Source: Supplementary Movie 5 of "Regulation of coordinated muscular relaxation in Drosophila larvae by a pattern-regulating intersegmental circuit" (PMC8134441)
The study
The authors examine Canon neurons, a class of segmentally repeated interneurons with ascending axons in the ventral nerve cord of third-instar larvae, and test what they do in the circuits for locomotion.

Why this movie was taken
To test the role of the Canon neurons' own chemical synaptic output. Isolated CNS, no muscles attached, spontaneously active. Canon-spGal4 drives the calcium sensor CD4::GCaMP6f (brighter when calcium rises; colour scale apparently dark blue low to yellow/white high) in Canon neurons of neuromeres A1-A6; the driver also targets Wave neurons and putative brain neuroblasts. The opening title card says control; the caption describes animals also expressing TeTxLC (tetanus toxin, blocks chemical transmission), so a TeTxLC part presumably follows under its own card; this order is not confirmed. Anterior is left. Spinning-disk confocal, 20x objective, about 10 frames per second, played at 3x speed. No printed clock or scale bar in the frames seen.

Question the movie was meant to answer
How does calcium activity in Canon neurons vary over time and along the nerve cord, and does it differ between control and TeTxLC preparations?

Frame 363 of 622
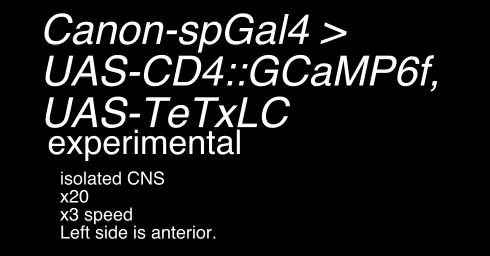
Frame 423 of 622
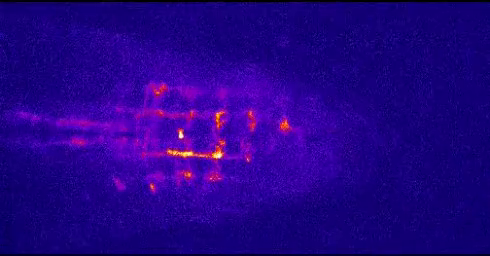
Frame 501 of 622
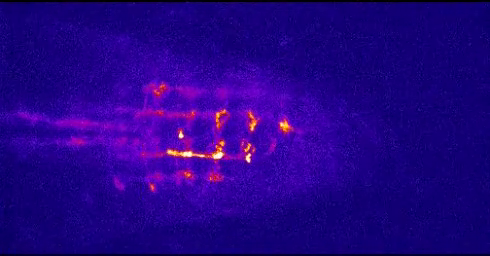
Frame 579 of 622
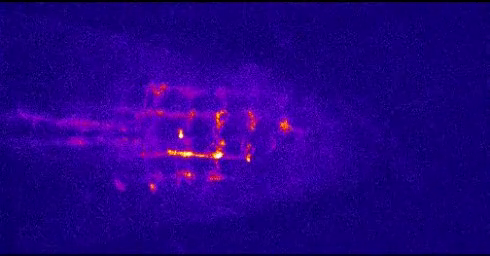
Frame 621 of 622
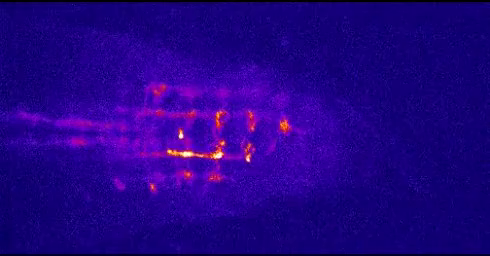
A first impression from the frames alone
Backward-type Canon wave starts on both sides but stops partway when driver-neuron release is blocked. Seen: the anterior pairs rise at 532 and the second and third neuromeres flare on both sides at 550. By 567 everything has dimmed with no comparable rear flare. The earlier event (461-479) stopped after about two neuromeres, whereas both control waves reached the rear (125-142, 266-302). Inference: output from these neurons may sustain propagation through an ascending or premotor loop. The movie offers one cord per condition. Isolated cords without toxin also abort waves, and Wave neurons share the driver.

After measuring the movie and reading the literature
Toxin-blocked nerve-cord waves fade before the rear
In one larval nerve cord whose Canon neurons cannot release transmitter, both head-to-tail activity waves shown start at the front on both sides and fade partway back, as the paper itself reports, counts and plots.

What cannot be tested here comes first. This movie holds one toxin cord, no motor-neuron signal and no Canon-only block, so it shows a wave that fades but cannot show why.

In a fly larva, backward crawling is driven by activity that sweeps from front to rear along the nerve cord. Canon neurons, repeated in each segment, fire in such a sweep just after the motor neurons. The first reader saw that when their transmitter release is blocked by tetanus toxin, the sweep begins on both sides and stops partway.

The pixels agree. In the control cord, 2 of 2 waves run the full length, in 23 of 24 band-and-side measurements; the exception is the weak rearmost band on one side. In the toxin cord, 2 of 2 front-started events fade. The one at 532-579 is clear in the three front bands on both sides, leaves a small residue in the fourth (0.06-0.07), and adds nothing in the last two. The residue counts against a clean stop, and the paper's own traces show a similar small bump. Motion and saturation are excluded. The rear can respond, because it brightens alone at 489-519.

Two toxin-free movies show waves that reach the last visible cells. There is no second toxin movie.

The finding is the movie's own title and Fig. 6g-i: 15 of 33 waves in seven toxin larvae were incomplete, against 0 of 25 in four controls. Eighteen toxin waves still finished, so Canon output makes completion reliable and is not strictly required. The authors pooled waves across larvae and were not blinded. They propose excitation between Canon neurons, which synapse on one another in both directions, and they concede other feedback routes. Wave neurons, which share the driver, are silent during these events.

The first reader's broader inference does not hold. Backward muscle waves in toxin larvae are slower but complete, in 9 peristalses from five larvae, so the excitatory locomotor wave seems intact. That evidence comes from semi-intact larvae, and the fading Canon wave from isolated cords; combining the two is inference.

Ordinary isolated cords sometimes fail too: 12 ± 15% of anterior starts were not followed by a wave. The 0 of 25 controls make this an unlikely full account. The same paper reports rear-only activity without toxin, and the control cord here has small rear rises before its waves, so the rear burst cannot be credited to the toxin. The finding is real and already published in the source.

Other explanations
1. Ordinary aborted starts of isolated cords. For: in toxin-free cords 12 ± 15% of anterior synchronous starts (the backward-type kind) were not followed by a wave, N = 10 (my earlier draft wrongly used 23%, which is the posterior figure). Against: 0 of 25 control Canon waves incomplete. About 10% as the sole cause of these two events.
2. Feedback through other Canon targets, or other driver cells. For: mixed driver, raised by referees and conceded. Against: Wave axons silent. Not excluded, about 20% as the main route.
3. Artefact of focus, drift, saturation or scaling. Against: no drift, pixel-class test, rear responds at 489-519. About 1%.
4. Rear refractory after its own burst. For: bands 4-5 were still slightly raised before event 2 (0.03-0.09). Against: event 1 failed before the burst. A few percent, event 2 only.

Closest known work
PMC8134441 (opened): the source; same genotype, preparation and result. Nothing of the finding is left as new.
PMC4637366 (opened, passages): toxin-free isolated cords, motor-neuron driver line; 12 ± 15% of anterior and 23 ± 24% of posterior synchronous activity is not followed by a wave, so both an aborted front start and rear-only activity are known there. Differs: other cells, no block.
PMC4829418 (opened, passages): A27h-GDL chain; local GDL activation halts the muscle wave itself.
PMC6572865 (opened, passages): Ifb-Fwd and Ifb-Bwd feedback neurons and transverse-muscle contraction; no stop of their own wave seen in the passages read.

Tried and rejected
Drift, repeated frames, saturation. 'Rear bands silent': narrowed, since band 3 keeps a small rise. 'Control fills all bands on both sides in both waves': narrowed to 23 of 24 band-sides. Matching the clip to one stretch of Fig. 6h: similar event pair, but the rear burst has no clear counterpart there, so identity is not claimed. Rear burst as a delayed continuation of event 1: possible in timing, not repeated after event 2. Rear burst as toxin-specific: rejected for lack of evidence.

